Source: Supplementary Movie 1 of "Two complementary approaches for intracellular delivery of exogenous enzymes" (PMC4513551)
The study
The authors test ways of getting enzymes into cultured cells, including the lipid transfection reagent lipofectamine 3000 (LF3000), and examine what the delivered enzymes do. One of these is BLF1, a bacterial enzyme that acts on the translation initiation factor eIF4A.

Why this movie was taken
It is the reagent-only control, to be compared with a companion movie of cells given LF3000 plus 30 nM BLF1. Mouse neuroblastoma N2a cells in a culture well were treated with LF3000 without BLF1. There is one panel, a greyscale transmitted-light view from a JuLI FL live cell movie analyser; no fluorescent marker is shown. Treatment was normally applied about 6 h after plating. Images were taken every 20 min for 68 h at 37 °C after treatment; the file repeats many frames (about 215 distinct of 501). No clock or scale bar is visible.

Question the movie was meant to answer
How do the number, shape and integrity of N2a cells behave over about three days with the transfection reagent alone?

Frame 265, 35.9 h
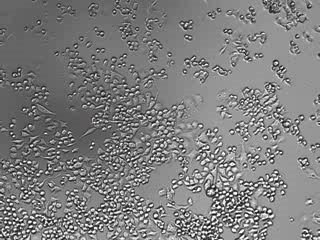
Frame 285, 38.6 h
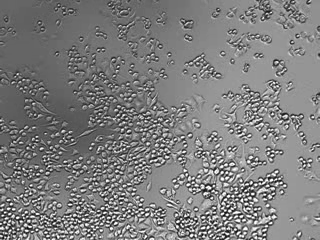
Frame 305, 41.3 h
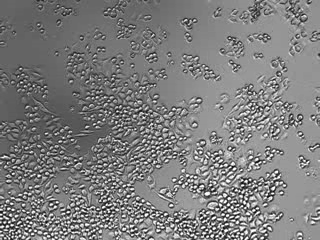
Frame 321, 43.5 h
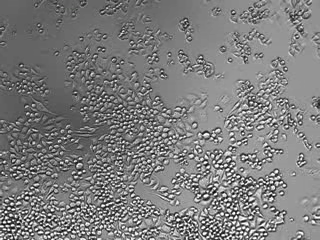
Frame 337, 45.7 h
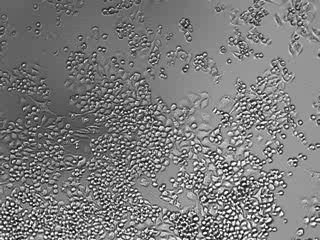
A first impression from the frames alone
A giant cell rounds once, respreads as apparently one cell, and then persists without visible division. The cell is flat until 42.8 h, a sphere at 43.2-44.9 h, and a single broad oval by 46.2 h. It remains recognisable to 68 h while small neighbours pack around it. Over a day without visible division, after one rounding episode, fits mitotic slippage or failed cytokinesis followed by cell-cycle arrest. Its steady position and outline also show that a large cell can hold substrate inside a dense layer. A small daughter hidden by neighbours is not excluded, and DNA is not labelled.

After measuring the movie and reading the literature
Large cell starts dividing, then becomes one again
In the reagent-only control, one large mouse neuroblastoma cell rounds up, shows two lobes in a single image at about 45 h, and within an hour has one outline again for the remaining 22 h, most simply a failed last step of cell division, although its nuclei were not imaged.

The test that would settle this, counting nuclei, cannot be run on this unlabelled video. What follows concerns one large N2a cell in the reagent-only control. The first reader saw it round up, flatten as one cell and sit undivided for a day, and proposed mitotic slippage or failed cytokinesis with arrest.

The cell is real and traceable. It is flat to 42.8 h, a sphere at 43.2-44.9 h, and one oval from 46.2 h to the end, with one closed outline and about 5 px of drift. There is no stage jump at the event.

The key detail lies in the interval the reader skipped. In one capture, at 45.0-45.3 h, the sphere is replaced by two stacked lobes with a dark cleft. The trough falls to 0.44 of the peaks; the capture before has none, the next is shallow (0.69), and the one after has no second peak. This looks like a deep furrow that came back together, which argues against slippage without a furrow.

One clear division near (240,160) gives the comparison. Its lobes of 10 and 12 px2 are separate cells of 22 and 23 px2 at the next capture. The target's lobes are 10.5 and 8.8 px2, but then trace as one object of 31.5, 33 and 41.5 px2. That area also fits two daughters pressed together. I put failed cytokinesis at about 55% and attached or hidden daughters at about 28%.

I looked for repeats. Among 36 other large-object tracks drawn from before frame 330, I found no second clear regression, but most are flat cells or crowds, so no rate follows. Two of three sites flagged in the BLF1 movie showed no furrow-and-rejoin sequence in sampled frames.

Two other claims weaken. A large sphere at the same place at 26.9-28.6 h broke into several bodies, one of which became the large flat cell, so this may not be its only abnormal division; identity there is inferred. Arrest is not shown: counts double in about 21 h, so 22 h without division is about one cycle. The remark about holding substrate only describes a steady outline.

The paper uses the movie to show growth, and neither its text nor its five figures mention this. Spontaneous cytokinesis failure is the main route to genome doubling in cultured mouse fibroblasts, furrow regression is established under v-Src, and Neuro-2a is already hyper-tetraploid. What remains is one probable example of a known behaviour, with nothing linking it to LF3000. Interest is low.

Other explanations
Completed division with daughters pressed together, or one flat and hidden (about 28%). For: the summed area fits, f336 keeps a cleft, f339 has a pale part, and control daughters can go flat and pale (f224-226). Against: one smooth closed rim with no persistent internal line for 22 h. Test needed: membrane label; cannot be run.
Identity swap, or the lobes being neighbours passing over (about 8%). For: crowding, small bodies. Against: continuous position; the cells above and to the left persist through every capture.
Mitotic slippage without a furrow, the first reader's other option (about 5%). For: one cell comes out. Against: lobes and cleft at f333.
Non-mitotic rounding, blebbing or compression artefact (about 4%). For: one capture only. Against: intermediate shapes on both sides of it.
LF3000 as the cause: cannot be judged, one cell and no untreated movie.
Arrest: not supported, the window is about one doubling time.

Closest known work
Nearest, PMC13147676 (passages opened): spontaneous whole-genome duplication in mouse embryonic fibroblasts, imaged every 20 min; over 80% of events were cytokinesis failure, and about 30% of binucleate cells later divided. Same: unprovoked failure and persistence as one cell. Differs: fibroblasts, cell-cycle and nuclear reporters, many cells. What is left as new: only a probable single example in Neuro-2a with LF3000.
PMC5412395 (passages opened): review; v-Src causes binucleate cells through cleavage furrow regression seen by time-lapse. Same sequence, oncogene-driven.
PMC11593031 (passages opened): Neuro-2a is hyper-tetraploid, 70-97 chromosomes, attributed to long culture; no live imaging in the passages read.
PMC9957731, PMC11269155 (not opened, abstracts only): polyploid giant cancer cells, including cytokinesis failure.
Searches for Neuro-2a live cytokinesis failure and lipofection-linked binucleation gave no direct match; title and abstract matching only.

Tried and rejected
Stage drift or splice at the event: shift 0.1 px or less; repeats are duplicates of one capture.
First axis profile: coordinates misplaced, discarded and remeasured.
Contour with size prior: takes in a neighbour at f334/336; redone in a check.
Large-sphere detector as a mitosis counter: rejected. On inspection most hits are flat cells or crowds, so 86 versus 5 tracks is not a count of spheres and no failure rate can be given.
Other large spheres as repeats: (228,156), (242,159), (254,150), (210,191) too crowded to score.
Internal dark spots as two nuclei: too few pixels, not used.
Size peak near f449 (61 px2, then 48): not a mitosis, no sphere forms.

